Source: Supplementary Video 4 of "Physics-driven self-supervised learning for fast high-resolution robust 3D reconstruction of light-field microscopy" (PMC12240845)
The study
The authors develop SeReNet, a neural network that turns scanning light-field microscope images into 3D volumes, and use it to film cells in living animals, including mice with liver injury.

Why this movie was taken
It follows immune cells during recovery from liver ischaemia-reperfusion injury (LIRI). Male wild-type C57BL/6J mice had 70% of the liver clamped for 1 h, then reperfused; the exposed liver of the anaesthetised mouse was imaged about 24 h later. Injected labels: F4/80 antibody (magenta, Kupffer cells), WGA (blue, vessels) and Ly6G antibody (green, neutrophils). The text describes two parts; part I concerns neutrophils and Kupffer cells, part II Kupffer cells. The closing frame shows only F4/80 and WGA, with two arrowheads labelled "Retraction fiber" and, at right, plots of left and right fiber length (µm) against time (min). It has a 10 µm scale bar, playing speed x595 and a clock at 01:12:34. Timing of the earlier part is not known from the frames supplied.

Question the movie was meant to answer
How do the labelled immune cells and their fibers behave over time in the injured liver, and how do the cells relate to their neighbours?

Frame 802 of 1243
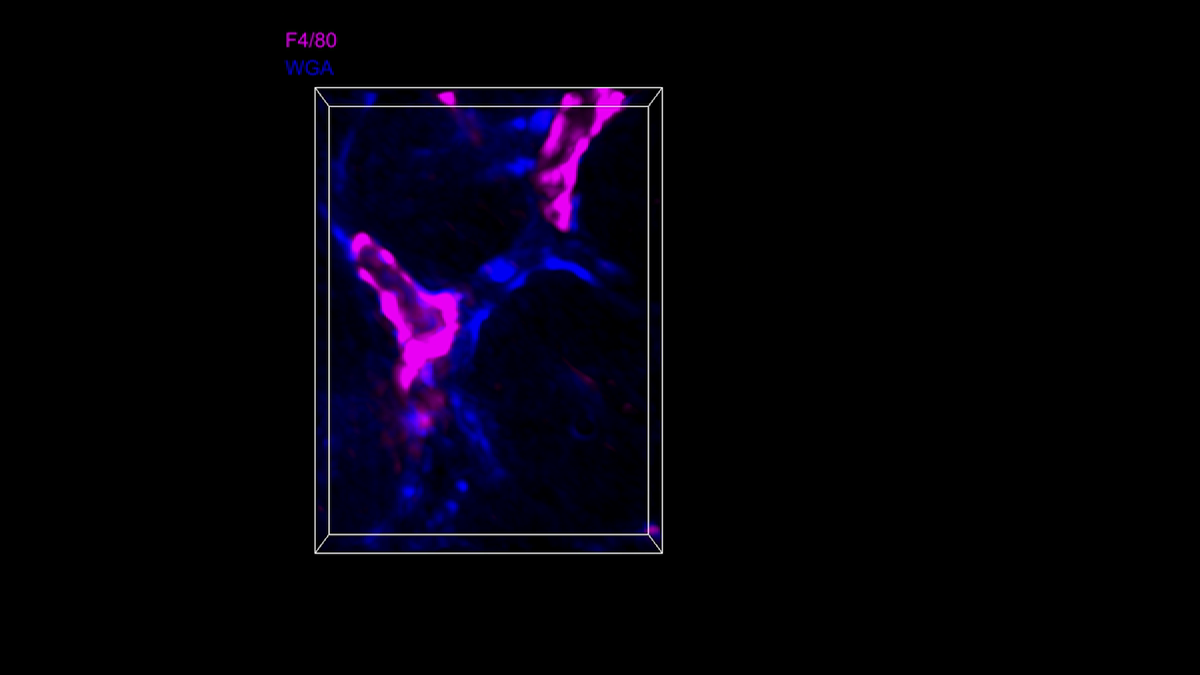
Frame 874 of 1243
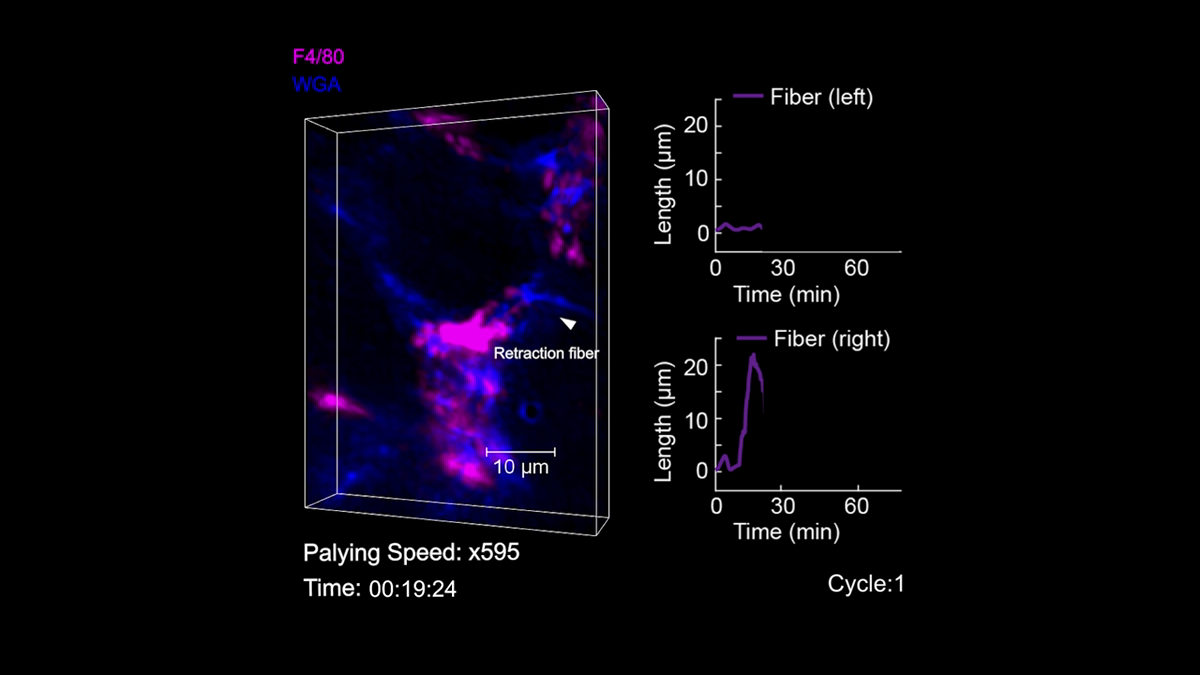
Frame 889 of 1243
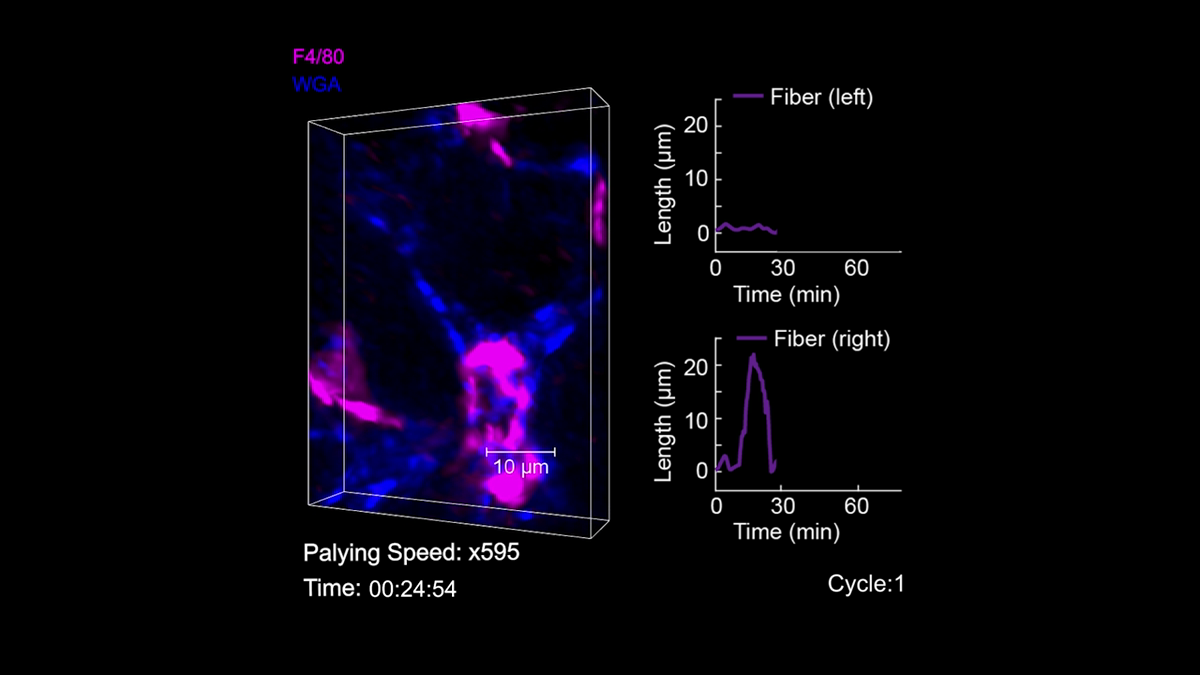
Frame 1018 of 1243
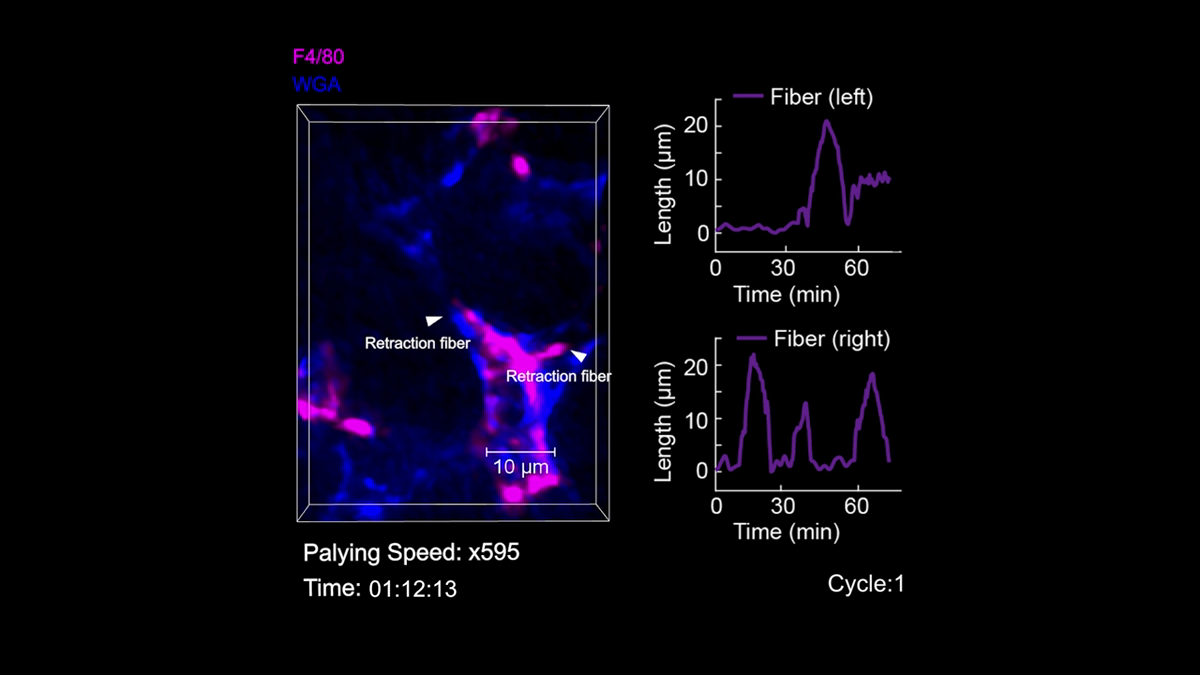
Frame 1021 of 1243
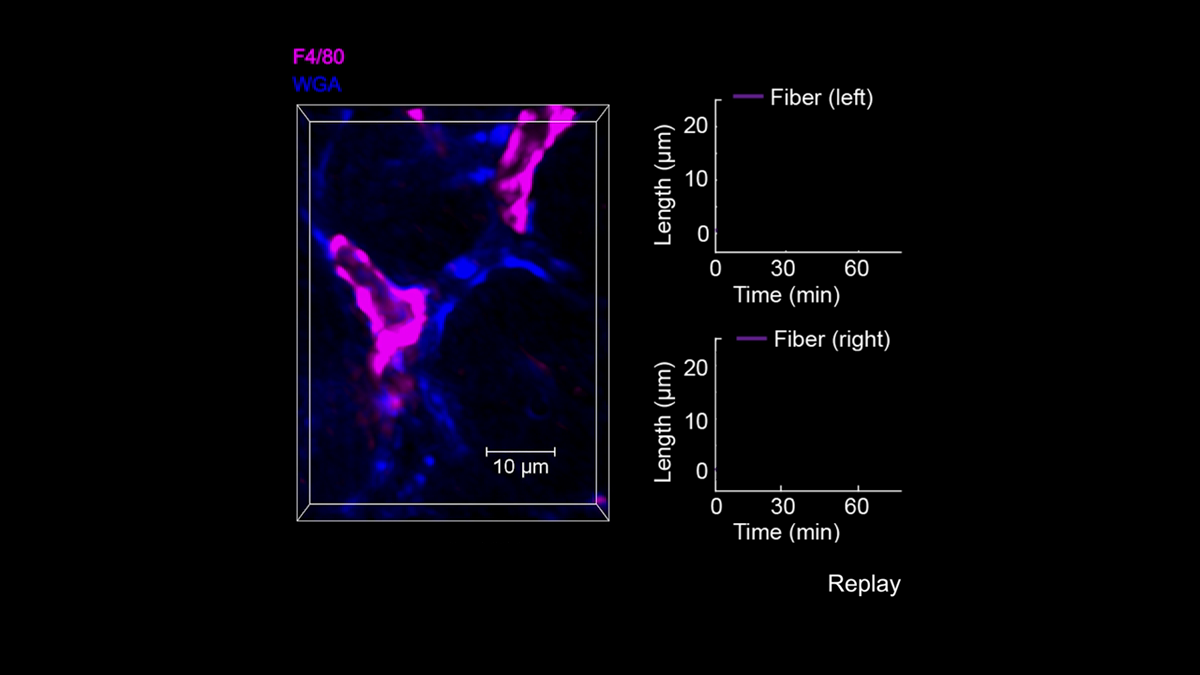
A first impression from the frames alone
The labelled retraction fibers grow and shrink repeatedly from a body that does not retreat. Seen: the right process reaches about 22, 13 and 18 µm in the plot and collapses each time; the left reaches about 21 µm, collapses and regrows to about 10 µm. The cell stays at the junction. Established: retraction fibers are normally left behind by a withdrawing edge, whereas repeated probing by Kupffer processes around a static body has been reported in uninjured mice (PMC9525399). Inference: these behave more like exploratory protrusions, so the label may merge two kinds of structure.

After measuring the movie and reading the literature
Kupffer cell arms repeatedly reach out and retract
In an injured mouse liver, one resident macrophage repeatedly extends arms into neighbouring vessel branches and pulls them back; the paper already plots this and calls the arms retraction fibers, but in this cell they lengthen while the body stays within about 2 µm, as the scanning arms already described for these cells do.

What cannot be tested here comes first: there is no actin, tension or tetraspanin marker, no inhibitor and only one cell. The cause of the arm movement is therefore unknown, and nothing below extends beyond this cell.

Kupffer cells sit in liver sinusoids and sample blood with moving arms. Part II follows one at a sinusoid junction for about 73 min, 24 h after ischaemia-reperfusion. The authors call its arms 'retraction fibers'; the first reader thought they looked like exploratory protrusions from a static body.

The cycles are real. The plotted right arm peaks near 21, 12 and 17 µm, and the left near 20 µm before settling at 10 µm. My F4/80 kymographs follow the plots in timing, with r of 0.94, 0.83 and 0.80. One of the four collapses is compromised by a tissue or focus jump of about 8 µm at 18-20 min.

The static body is partly right. In 4 of 4 main extensions the lower body moved 2 µm or less, never away from the growing arm. The same tracker recovered the jump and a 5.5 µm rise of the lower pole, although a first control on the withdrawing arm failed. Before that, at 0-7 min, the cell withdrew an 18 µm arm from the left branch and filled the lower one, which the published left curve does not count.

A retraction fiber is a tether from the rear of a migrating cell, so 0 of 4 extensions fit the name. Scanning protrusions on a static Kupffer body are already described in control mice. I put that reading at about 75%. Against it, the far left arm is faint and broken at its peak, the first right arm beads as it shortens, and faint puncta appear in the vacated left branch at 8-9.5 min. Whether part I shows a different kind of structure was not measured.

The main rival is pulling by, or growth toward, an unlabelled cell. WGA-bright signal precedes F4/80 at some positions in 4 of 5 advances, but not in the second right one. In the same movie 21 of 34 WGA gains are not followed by F4/80, including the large left-junction mass at most of its area. That mass stays put as the arm shortens, against pulling.

The paper reports 'elongation and contraction' and plots both lengths in Fig. 4e. What remains is a naming objection with one measured support, so interest is low.

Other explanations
(1) Arm pulled out by an unlabelled cell, about 12%. For: WGA-bright, F4/80-negative signal rises at some positions before F4/80 in 4 of 5 examined advances (lower branch, right1, left, right3). Against: right2, the fifth, shows no consistent lead (blue after red at 3 of 7 positions, baseline already high at the others). At the left junction WGA-bright area goes 11 to 48 µm² (38 to 44 min) but stays in place while the arm shortens, so it is a possible target, not a carrier. In the within-movie null, 34 merged WGA gains: 13 followed by F4/80, 21 not; of 7 large ones 5 followed, 2 not, and the left junction mass was one of the 2 (hit 0.23).
(2) Drift or focus: about 5% for the whole pattern; real for one collapse. Against: control WGA region steady at 54-65 over 28-72 min and left and right lengths not locked together (plotted r = -0.20).
(3) True retraction fibers: about 5%. Predicts the body moving away as the fiber lengthens; 0 of 4 did.
(4) Flow or sinusoid calibre change: about 3%; not tested, flow is not imaged, and most possible for the 0-8 min rearrangement.

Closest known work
Nearest: PMC9525399 (opened): protrusions of Kupffer cells in control mice show 'highly active motility, in contrast to the static cell body'. Same: cell, antibody label, moving arms, static body. Left as new: only the setting (24 h after ischaemia) and the measurement that the body moves 2 µm or less in 4 of 4 extensions of one cell.
PMC7527534 (opened): Kupffer protrusions 'continually scanning back and forth'; no injury or length trace in the passages read.
PMC11473597 (opened): retraction fibers extend from the rear of migrating cells.
PMC11994454 (opened): related light-field paper using 'elongating retraction fibers' for dendritic cell-T cell contact in spleen.
PMC9786993: search opening only, not opened.

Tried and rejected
Automatic body/arm segmentation failed in 22 frames and gave false left arms and unstable centroids. Box-corner rectification unreliable. Ring landmark dropped after frame 871 (score 0.62-0.75). Withdrawing-arm control for the body tracker failed and was replaced by the jump and lower-pole controls. WGA mass against left length: r = 0.75, best 0.80 with the mass LAGGING about 2 min, so it does not show that WGA leads. My first draft said 'about four of five' for WGA lead before right2 had been measured; right2 came out against. My first draft also said no F4/80 was left behind after the early withdrawal; faint puncta are present at 8-9.5 min. Four searches on Kupffer retraction fibers, ischaemia or migration gave no closer report.

